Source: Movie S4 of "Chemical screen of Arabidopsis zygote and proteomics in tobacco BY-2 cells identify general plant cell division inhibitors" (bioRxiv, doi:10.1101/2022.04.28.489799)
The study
The authors screen chemical libraries on Arabidopsis zygotes for compounds that affect plant cell division, then use tobacco BY-2 suspension-cultured cells for live imaging and phosphoproteomics to look for the events and proteins concerned. PP2, from a kinase inhibitor library, is one of the compounds studied.

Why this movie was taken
To compare dividing BY-2 cells without compound and with PP2. The cells carry fluorescent markers for PAKRP1 (a class II Kinesin-12 motor protein) and for microtubules (MT). The frames are coloured green and magenta; the text available does not say which colour is which marker. A title card reads "Control cell (no compound)"; a PP2-treated cell is expected later in the same file, but the order and further labels could not be checked. Images were taken every 30 s. The printed clock is min:sec from anaphase onset and probably restarts for each cell; the last frame reads 31:30. Scale bar, if shown, 10 µm.

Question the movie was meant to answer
Where are PAKRP1 and microtubules during division, how do they change over time, and do they differ, if at all, between cells with and without PP2?

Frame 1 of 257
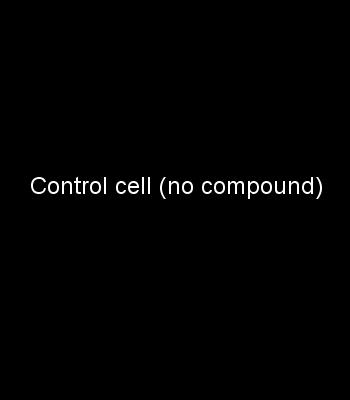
The system is a tobacco BY-2 cell, which has to build a new wall between its daughters from the inside out. In plant cells generally, the spindle separates the chromosomes, and microtubules between the daughter nuclei then form the phragmoplast: two opposed arrays with their plus ends facing a midzone. Vesicles carried along these microtubules fuse there into a cell plate. Microtubules are lost behind the maturing plate and added at the edge, so the array opens into a ring that travels out to the parental wall. PAKRP1, a class II Kinesin-12, is known from other work to gather at the plus ends in the midzone, where it helps keep the two halves organised and opposed (PMC6747500).

The experiment follows both markers through division, timed from anaphase onset, to ask whether PP2 changes PAKRP1's recruitment, the microtubule array or its expansion. PP2 is best known as an inhibitor of animal Src-family tyrosine kinases; plants lack clear Src counterparts, so its target here is open, and any effect could be on the motor, the microtubules or a kinase upstream.

No cell is visible yet: the title card says only that an untreated control comes first, so its division stage and marker positions are still unknown. This cell will set the baseline.

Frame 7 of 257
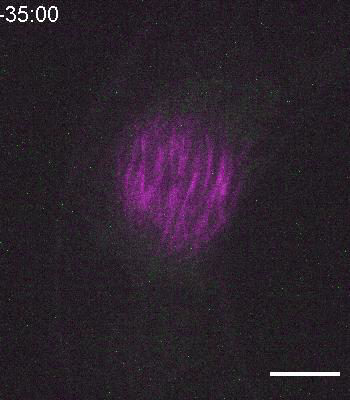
The control cell has already built a mitotic spindle and is holding it before anaphase: the clock reads 35 min before chromosome separation. Long bundles run roughly parallel through a body nearly 20 µm across, most likely the microtubule marker on kinetochore fibres and neighbouring spindle microtubules. The ends are broad rather than drawn to points, as expected in plant cells, which lack centrosomes. The chromosomes are unlabelled, so late prometaphase and metaphase cannot be told apart; the cell is probably still capturing or aligning them, with the checkpoint delaying anaphase.

The other marker, presumably PAKRP1, forms no line or band and is at most a faint haze around the spindle. The motor may be dispersed in the cytoplasm, with no phragmoplast midzone yet to gather on, or too scarce to detect.

Recording begins well before anaphase, which gives a spindle-stage baseline.

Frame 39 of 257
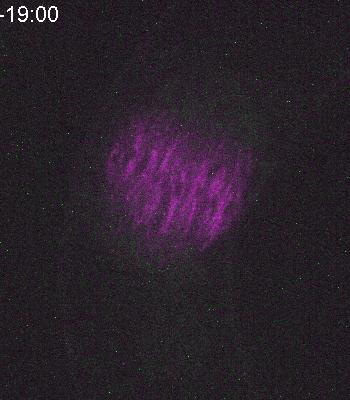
The control cell keeps its spindle in a steady state and still has not entered anaphase, with 19 min to go. The array persists for these 16 min although individual bundles brighten, fade and change position between time points. This fits microtubules being continually replaced and re-bundled while the overall structure holds, though bundles moving through the focal plane would look similar.

The spindle broadens modestly, from about 17 to 21 µm across, and its bundles lean a little further over. The spindle is probably rocking or settling in the cytoplasm while kinetochore fibres reorganise. It neither elongates nor opens a clear gap between two halves, so there is no sign of chromosome separation. A wait this long suggests that the checkpoint is not yet satisfied, but unlabelled chromosomes leave that a guess.

The presumed PAKRP1 signal remains a faint haze outside the spindle with no enrichment on its bundles, so spindle microtubules alone do not visibly concentrate the motor here.

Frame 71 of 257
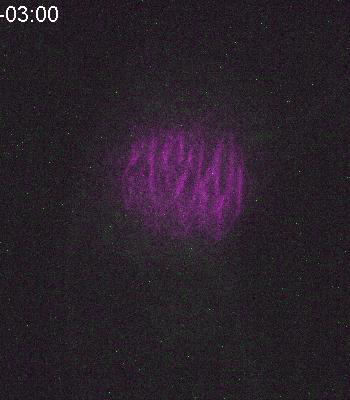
The control cell is still in its pre-anaphase spindle three minutes before chromosome separation, but the array has straightened. The bundles lean clearly until about 13 min before anaphase, then swing closer to upright, and by now they lie more nearly parallel, with more even ends. This could be the spindle turning as a unit, or kinetochore fibres realigning as the last chromosomes settle at the equator; without a chromosome label I cannot separate these. Tilt out of the focal plane could add to it.

The spindle gives back about half of its earlier broadening by 13 min before anaphase and then varies between about 18 and 20 µm, so the broadening was a slow, reversible change of shape and not a step toward anaphase. Individual bundles keep changing while the array persists, and no midzone gap or sustained elongation foreshadows anaphase.

Presumed PAKRP1 still forms no band on or between the bundles. If the motor is present, mature spindle microtubules are not enough to concentrate it visibly, which leaves a clean baseline for any recruitment after anaphase.

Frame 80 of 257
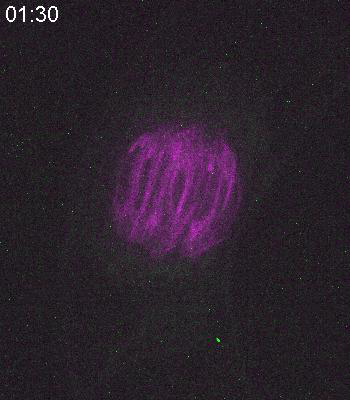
The control cell has entered anaphase, and its spindle is being remodelled from a structure that holds chromosomes into one that separates them. Up to onset the bundles are short and often interrupted. Within 90 s, longer, cleaner bundles run across the equator with darker gaps between them, the outer ones bowing, while microtubule signal thickens toward both ends. The likely cause is loss of sister cohesion: kinetochore fibres shorten toward the poles with their chromosomes, exposing interzonal microtubules that span the middle. The chromosomes are unlabelled, so their movement is inferred.

The spindle is also elongating: the array is already about a quarter longer than three minutes before onset, beyond its earlier fluctuation, and it narrows as it lengthens. The poles are thus probably being pushed apart by sliding or growth of the interzonal microtubules while the kinetochore fibres shorten. The change is abrupt after the long wait, as expected of a checkpoint-released switch.

Presumed PAKRP1 still forms no equatorial band. Interzonal microtubules alone therefore do not visibly recruit it this early; it may need a more organised plus-end overlap or later changes in phosphorylation.

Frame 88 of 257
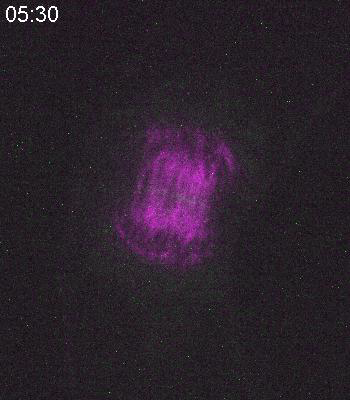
The control cell is converting its anaphase spindle into a young phragmoplast. Until about 4 min, long bundles still span the equator while the array narrows and goes on lengthening, to about a third longer than before anaphase. Within the next 90 s the interzone fills with denser microtubule signal and becomes a compact block roughly two-thirds of the earlier spindle width. Dimmer zones now separate this block from remnants of polar microtubules, probably where the unlabelled chromosomes have arrived and exclude microtubules. New nucleation along interzonal microtubules, plus bundling of surviving ones, probably drives the thickening; gathering of existing bundles alone would be a weaker explanation for so rapid a gain.

The block is brightest in two opposed halves, and the second marker now gathers between them: PAKRP1 is first detectable at the middle at about 4:30 to 5:00 and forms a thin, patchy midzone line by 5:30. This supports the marker assignment. Recruitment comes as the bipolar array takes shape, minutes after interzonal bundles were exposed, so it probably requires organised plus ends or a mitotic-exit change in phosphorylation. In Arabidopsis, the crosslinker MAP65-3 reaches the overlap before PAKRP1 and is needed to hold it there (PMC6747500), which would fit this delay.

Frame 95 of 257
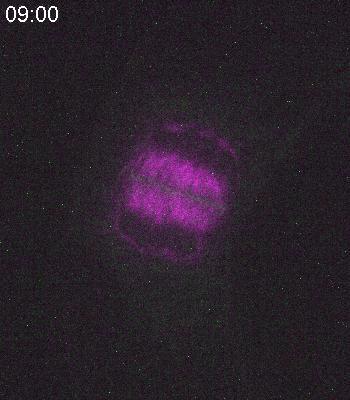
The control cell now has a true bipolar phragmoplast, with PAKRP1 focused at its midzone. The thin line of 5:30 strengthens by 6:00, brightest on one side of the array, and spans nearly its full width by 7:00. As the line strengthens, the two microtubule halves separate across a narrow, microtubule-poor seam. Motor gathering and plus-end sorting thus proceed together, and these frames cannot show which drives the other. The position supports the marker assignment and fits PAKRP1 collecting at plus ends.

The array then widens by roughly a fifth and shortens along its axis, with PAKRP1 extending alongside. New microtubules are probably being added at the sides while those spanning the middle are trimmed. It is still a filled disc in this view, with no central clearing.

Polar spindle remnants thin to faint rims around dark zones, probably microtubules surrounding re-forming daughter nuclei. Cell plate assembly may have begun, but no marker here reports it.

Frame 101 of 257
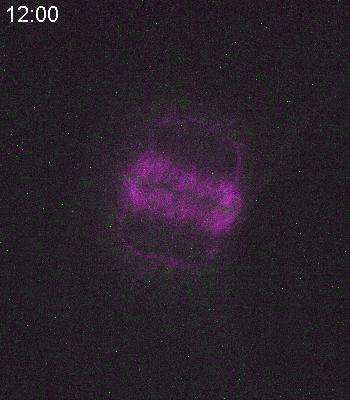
The control phragmoplast is changing from a filled disc into an expanding ring, seen here in side view. Until about 10:30 the two microtubule halves stay dense across their width. From 11:00 the interior dims and shortens along the division axis, and by 12:00 the strongest signal lies at the two lateral edges, with the array roughly a fifth wider than at 9:00. Bleaching would not spare the edges, so microtubules are probably being lost where the plate is maturing while nucleation continues at the margin. Clearing is only partial, and the plate itself is unlabelled.

PAKRP1 still marks the whole midzone through about 10:30, then fades along the inner seam. Between 11:00 and 12:00 it stays detectable at the outer edges, more clearly on one side, while the centre loses its line. The motor thus leaves the centre as the central microtubules thin, and persists where the array is still growing.

The dark zones on either side enlarge and round up within faint microtubule rims, consistent with daughter nuclei re-forming and swelling.

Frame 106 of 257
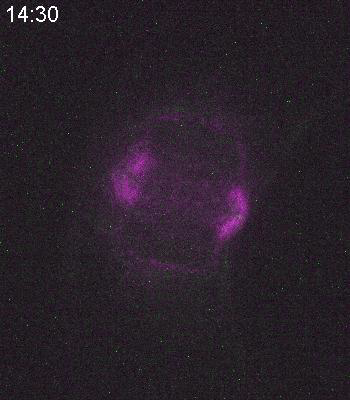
The control phragmoplast has completed its change from disc to ring by clearing its centre, with clearing outpacing outward growth. Central microtubules fade steadily from 12:00 and leave only haze by about 14:00, while the array widens by just under a fifth, to about 20 µm. Two compact packets remain, the ring cut in side view. Microtubules are probably depolymerising over the maturing plate, freeing tubulin for new growth at the margin; in other plant cells, MAPK signalling to microtubule-associated proteins such as MAP65 promotes this turnover.

Each packet stays bipolar, its halves meeting at a narrow seam. They form a shallow chevron, with the midzone outermost and the far ends leaning inward toward the daughter nuclei, perhaps because the microtubules bend around them.

Faint PAKRP1 signal is discernible at the seams of both packets, but not across the cleared centre. The motor therefore appears to stay with plus ends at the expanding edge rather than remain on the plate left behind.

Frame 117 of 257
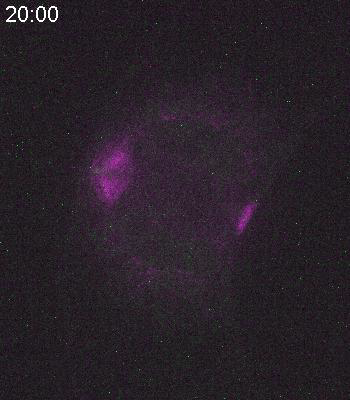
The control phragmoplast ring is still travelling outward, but its two cut sides now behave differently. Its outer span grows by about a fifth, mostly on one side, where the packet advances steadily and stays broad, with two opposed halves. PAKRP1 is clearest here from 15:30 to 17:00, at the outward-facing part of the seam, and a faint trace persists at 20:00. This strengthens the view that the motor stays with plus ends at the leading margin, where new microtubules are probably being added.

The opposite packet moves little after about 17:00. It loses its chevron shape, then thins to a straight sliver about half its former length, with no clear seam or PAKRP1. It has probably reached the parental cortex and begun to disassemble, although the cell boundary is unlabelled and a shift in the ring's plane could also narrow it. In other plant cells, off-centre cell plates often attach on one side first.

The microtubule rims around the daughter nuclei also fade.

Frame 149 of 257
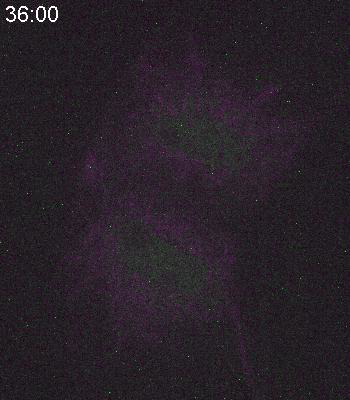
The control cell is finishing cytokinesis, taking its phragmoplast apart one side at a time. The thin packet disappears by about 24:00, supporting the earlier view that this side reached the cortex first. The other packet compacts and advances until about 25:30, then stays put, shrinks from about 28:00, and is only a trace by 36:00. It has probably met the parental wall, where growth stops and depolymerisation takes over, though neither wall nor plate is labelled.

PAKRP1 marks this last packet's midzone throughout its advance and is strongest at 25:30 to 27:00, around the time the packet stops. It then falls quickly: about half is gone by 28:00, when microtubules have only begun to decline, and by 30:00 it is near the noise while more than half of the microtubule signal remains. Motor loss and disassembly thus start close together, with the motor leaving faster.

The presumed PAKRP1 signal also builds inside both daughter nuclei, detectably from about 21:00 to 23:00 in one of them, so it begins while the midzone line is still present. That suggests import from a cytoplasmic pool as well as released or newly made motor, although autofluorescence is possible. A microtubule haze with a few strands spreads from the nuclei, probably the returning interphase array reusing freed tubulin.

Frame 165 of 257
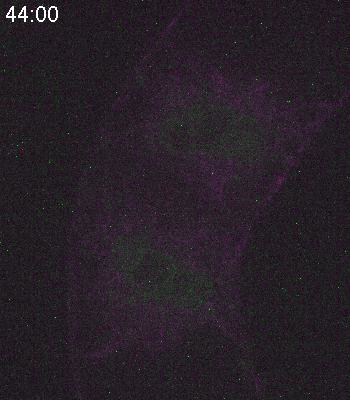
The control daughters have left cytokinesis behind and are rebuilding their interphase microtubule arrays. The last trace of phragmoplast beside the parental wall is gone by about 38:30, and no PAKRP1 line returns between the nuclei. Microtubule haze persists around both nuclei, with strands reaching outward. A strand already follows one margin of the lower daughter at the start of this interval; from about 38:30, and more continuously from 41:00, faint microtubule signal follows the other cell margins too, with a brighter stretch along one side by 44:00. In plant cells generally, microtubules radiate from the nuclear surface to the cortex after division and become part of the cortical array (PMC5997327), which probably explains this order, although nucleation at the cortex itself would look similar.

The presumed PAKRP1 signal stays diffuse in both nuclei. Darker areas within them, faint before now, stand out clearly by 42:00 to 44:00, probably nucleoli that exclude the protein. This fits soluble motor held in the nucleoplasm, away from the new microtubules, but the signal is weak and autofluorescence remains possible.

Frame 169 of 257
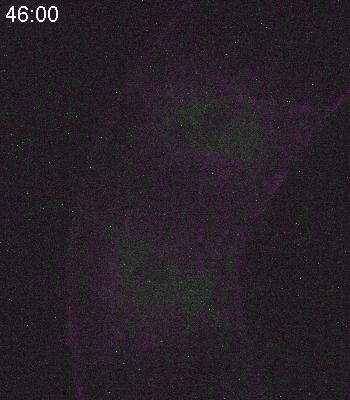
The control daughters remain in early interphase, and two minutes bring only small changes in their microtubules. The bright cortical stretch beside the upper daughter stays in the same place and looks slightly longer and more continuous. Signal along the opposite margin of the lower daughter is also easier to follow. This persistence suggests stable sites where cortical microtubules are accumulating, probably through nucleation and bundling at the membrane, although small focal shifts could alter such weak signal. Microtubules still surround both nuclei: the patch reaching from the upper nucleus toward its sister is replaced by a band close to the nuclear surface, consistent with continuing turnover there.

The presumed PAKRP1 signal remains in both nuclei around darker, probably nucleolar areas. It forms no line between the daughters and does not follow the cortical microtubules. Microtubules alone therefore still do not visibly recruit the motor, perhaps because the nuclear pool is kept away from them or the array lacks the phragmoplast's opposed plus ends.

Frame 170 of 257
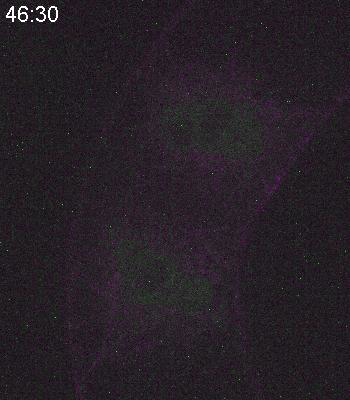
The control daughters stay in early interphase, and nothing clearly changes over these 30 s. Cortical microtubules beside the upper daughter persist in the same stretch, perhaps followed a little further along the margin, and microtubule signal still surrounds both nuclei. The band close to the upper nucleus looks more diffuse, and a faint strand now seems to run from beside the lower nucleus toward the cell margin. That strand would fit microtubules linking the nuclear surface to the cortex, but both differences are within the flicker of such weak signal, so I would not call either an event.

The presumed PAKRP1 signal stays in both nuclei, with darker, probably nucleolar interiors, and no line forms between the daughters. The nuclear pool therefore looks stable on this timescale, as expected if the motor's work in this division is over.

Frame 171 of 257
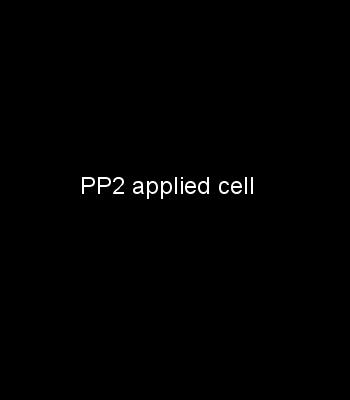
The control record ends with both daughters in early interphase, and the title card now introduces a different BY-2 cell, treated with PP2. No cell is visible yet, so nothing can be said about the compound's effect.

The control gives the sequence to compare against: PAKRP1 formed no band on the spindle, gathered into a thin midzone line by 5:30 after anaphase onset, spanned the array by 7:00, followed the expanding margin as the centre cleared by about 14:00, and faded between 27:30 and 30:00, before the last microtubule packet dispersed. The presumed motor signal built up in the daughter nuclei from about 21:00, overlapping with the last of the midzone line.

If PP2 acts on PAKRP1 recruitment, the midzone line should be late, weak or absent while the microtubule halves still form. If it acts on microtubule turnover, clearing and outward growth should slow even with the motor in place. One cell per condition cannot separate drug effects from normal variation.

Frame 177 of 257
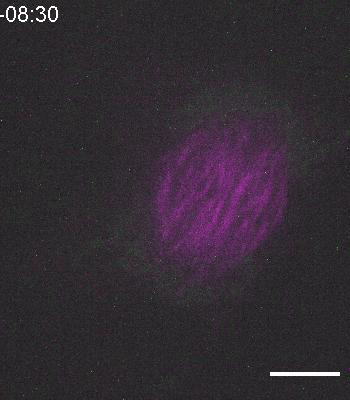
The PP2-treated cell has assembled a bipolar spindle and is holding it 8.5 min before anaphase, so PP2 has not prevented spindle formation here, although the movie does not say how long the drug has been present. Microtubule bundles run roughly parallel along an oblique axis and bow outward at the flanks. The spindle is about as wide as the control's but roughly a quarter to a third longer along its axis, about 18 µm against 14; with one cell each, and with tilt possible, this may be ordinary variation. The clock counts from anaphase onset, so this cell does go on to separate its chromosomes; whether its wait was longer or shorter than the control's cannot be judged from where the recording starts.

The presumed PAKRP1 signal is a haze in the cytoplasm, mainly beyond the spindle ends, with no band at the equator or along the bundles. It stands clearly above the background outside the cell, so the marker is probably present. The control looked the same at this stage, so the absence of a band is not a drug effect. The informative comparison comes after anaphase, when the control motor gathered at the midzone.

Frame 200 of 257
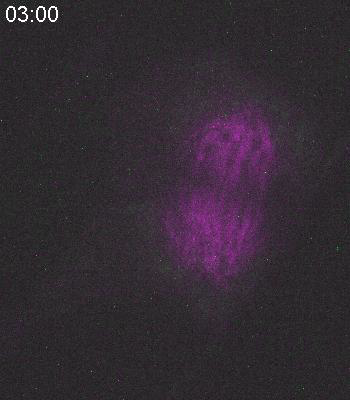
The PP2-treated cell enters anaphase and rapidly divides its spindle microtubules into two masses, so PP2 does not block this switch. Until 1 min before onset the spindle keeps its size and slant while individual bundles change. By 1:00 it is narrower, with long, regular bundles spanning the equator, probably interzonal microtubules exposed as kinetochore fibres shorten, much as in the control.

By 3:00 the array is roughly a quarter narrower than before anaphase, and a dim, pinched zone separates two dense halves, with only faint microtubule signal bridging it. In the control, long bundles still crossed the equator until about 4 min. PP2 may therefore be weakening or hastening the loss of interzonal microtubules, but cell variation, tilt, or an unlabelled chromosome mass creating the gap could also explain it.

The spindle also elongates, from about 18 to 22 or 23 µm by 3:00, at least as far in absolute terms as the control over the same time. Pole separation thus works in the presence of PP2. PAKRP1 forms no line in the gap; the control had none this early either, so recruitment remains untested.

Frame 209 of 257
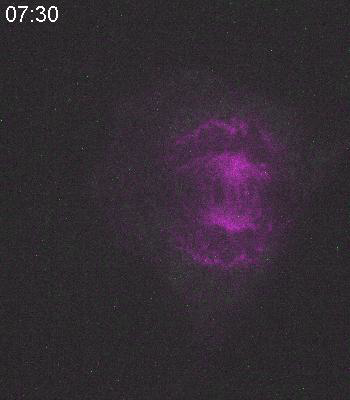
The PP2-treated cell begins building phragmoplast halves, but by 7:30 they have not joined into a compact array with a PAKRP1-marked midzone. A few distinct bundles still bridge the equator at 3:30 to 4:30, so interzonal microtubules were not all lost. By 5:30 microtubules gather into two dense masses facing each other, with dark zones behind them that are probably re-forming nuclei inside microtubule rims. That makes chromosomes an unlikely cause of the gap I described at 3:00.

Only fine, faint microtubules cross the broad space between these masses, which hardly narrows by 7:30. The control had two halves meeting at a tight seam by 7:00, with PAKRP1 along it; here no motor line appears, and the motor signal stays diffuse, strongest in the cytoplasm outside the array. New microtubules probably still form near the nuclei, while plus-end growth, stability or overlap at the midzone is poor. Missing PAKRP1 could cause this or result from it: in Arabidopsis, microspores lacking PAKRP1 and its close relative fail to make a bipolar array, but PAKRP1 is itself lost from the midzone without the crosslinker MAP65-3 (PMC6747500). The persisting diffuse signal makes absent expression unlikely, though weak expression and cell-to-cell variation remain possible.

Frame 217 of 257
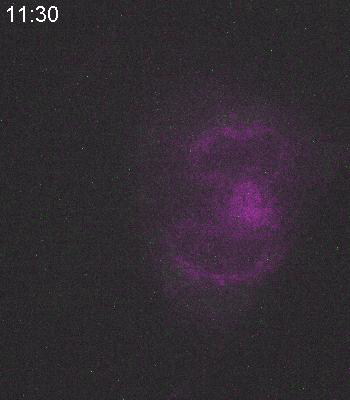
The PP2-treated cell's two microtubule masses finally join, but into one disordered body rather than a bipolar phragmoplast. Microtubules fill the gap between 8:00 and 9:00, so growth into the midzone is delayed rather than blocked. A shallow dip between the two masses fades by about 10:00 without narrowing into a seam, and no PAKRP1 line appears. The plus ends are probably interpenetrating without being sorted into two opposed halves, as might happen if PAKRP1 cannot gather there.

From 9:30 the body shortens along the division axis by roughly a quarter and loses about a third of its area, mainly on one flank. By 11:30 it is a compact, off-centre clump, whereas the control was opening its centre while its edges advanced. Microtubule loss may therefore be outpacing organised addition at the margin, although tilt or a blurred focal plane could hide a seam or second packet.

The dark zones inside the polar microtubule rims enlarge and round up, consistent with re-forming daughter nuclei. Mitotic exit thus appears to continue despite the abnormal array.

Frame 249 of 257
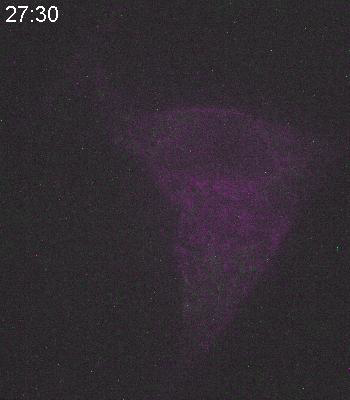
The PP2-treated cell loses its phragmoplast without ever expanding it, then goes on to an interphase-like microtubule array. The off-centre clump shrinks and dims by 14:00 and is gone by 17:00, with no second packet, travelling ring or PAKRP1 line; the control's last packet lasted until about 36:00. Microtubules probably depolymerise faster than they are renewed, perhaps because plus ends were never stably opposed. A cell plate spanning the cell is therefore unlikely, though wall and plate are unlabelled.

Freed tubulin probably feeds the haze that spreads by 19:30 and becomes a fine meshwork, with strands reaching outward by 27:30. Mitotic exit thus continues while cytokinesis probably fails. Two dark nuclear zones, each in a microtubule rim, stay in view until about 19:30; after that only one remains clear and its sister is covered by meshwork, probably because it has left the focal plane. The straight microtubule edge beside the clear zone from about 22:00 could be its surface or a partial plate.

The presumed PAKRP1 stays diffuse and shows no build-up in the clear nuclear zone. The control's nuclei already stood well above their cytoplasm by this time, so nuclear accumulation is also weak or missing here, although low expression could contribute.

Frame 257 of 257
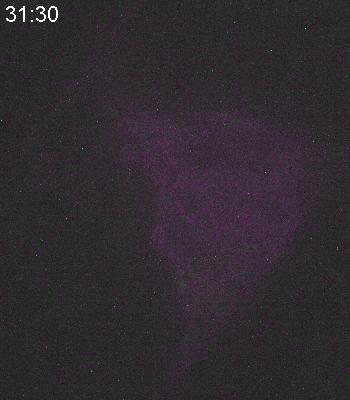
The PP2-treated cell ends the record with microtubules spread through one continuous body of cytoplasm, and no phragmoplast has re-formed. The meshwork beside the clear nuclear zone loses its bright patches from about 29:00, and its straight edge softens to a faint boundary by 31:00. Microtubules there are probably turning over and redistributing, although bleaching or focal drift would also dim them. The fading favours a transient nuclear-surface array over a lasting partition, but an unlabelled plate cannot be excluded.

The microtubule-containing region bulges on one flank, where a second, weakly darker area appears inside a faint rim by 31:00. It lies in the half of the cell where the sister nuclear zone was last seen, so it is probably that nucleus returning to the focal plane. If so, two nuclei share cytoplasm with no visible division between them, as failed cytokinesis would produce.

PAKRP1 still forms no midzone line and shows no convincing nuclear build-up. In this cell, PP2 treatment thus accompanies successful anaphase but a failed bipolar, expanding phragmoplast. The diffuse motor signal seen throughout makes simple absence of the marker unlikely; whether failed motor recruitment is cause or consequence of the disordered array remains unresolved.

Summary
A BY-2 cell separates its chromosomes with a spindle, then builds a phragmoplast, two opposed microtubule arrays that guide cell plate assembly outward to the parental wall. The control held its spindle from at least 35 min before anaphase. After onset the spindle elongated by about a third, with long bundles spanning the equator, and by 5:30 they had thickened into a compact array. PAKRP1 formed a thin midzone line by 5:30 and spanned the array by 7:00 as the two halves sorted apart. The centre cleared between 11:00 and 14:00, and the remaining ring moved outward with PAKRP1 at its seams. One side disassembled by about 24:00, the other by about 38:30. Presumed PAKRP1 built up in both daughter nuclei from about 21:00, while interphase microtubules returned.

The PP2-treated cell also entered anaphase and elongated its spindle, but its microtubule masses stayed apart until about 8:00, then merged without a tight seam or PAKRP1 line. The body shrank to one side, disappeared by 17:00 without expanding, and gave way to an interphase-like meshwork. Cytokinesis probably failed, though wall and plate were unlabelled.

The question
The movie answers this partly. In the control, PAKRP1 is diffuse around the spindle, gathers at the phragmoplast midzone (frames 87–95), stays at the expanding edges as the centre loses it (about 99–132), falls to near the noise between frames 132 and 137, and builds up in nuclei from about frame 119. Microtubules pass from spindle to bipolar disc, ring and interphase array. With PP2, a bipolar spindle forms (frame 177), somewhat longer than the control's, and anaphase proceeds (194–200), but no PAKRP1 line or expanding bipolar phragmoplast appears (209–249). The difference is visible, but there is one cell per condition here and the PAKRP1 signal is weak. A diffuse PAKRP1 haze in the PP2-treated cell makes missing expression unlikely. A companion movie (S5) of the related motor PAKRP1L shows the same contrast: a midzone line in its control cell and none in its PP2-treated cell. Whether motor loss causes the microtubule defect is not shown. Marker identities are inferred from their positions.

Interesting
1. Presumed PAKRP1 starts to fill the control nuclei while the midzone line is still present, but shows no convincing build-up with PP2. Import may draw on a cytoplasmic pool as well as motor released from the midzone. Confidence is moderate for the order and low for the difference with PP2, because autofluorescence, display scaling or weaker expression could explain it. Photoconverting midzone PAKRP1, imaging unlabelled cells and mutating candidate import signals would test it.

2. PAKRP1 on the control's last packet peaked as the packet stopped advancing, lost about half its signal by 28:00 and was near the noise by 30:00, while more than half of the microtubule signal remained. Motor release might trigger disassembly, or both might respond to contact with the cortex. Confidence is moderate for the order, since both declines begin close together, and low for cause. Quantifying both signals in many cells with a membrane marker, and comparing a non-releasing motor mutant, would help.

3. The PP2-treated cell rebuilt a meshwork after its phragmoplast collapsed, with a probable second nucleus reappearing in shared cytoplasm where the sister nuclear zone had last been seen. Mitotic exit may proceed without completed cytokinesis. Confidence is moderate for the first and low to moderate for the second. Histone and membrane markers with three-dimensional imaging would show whether the cell is binucleate; washing PP2 out at different stages would show when the drug matters.

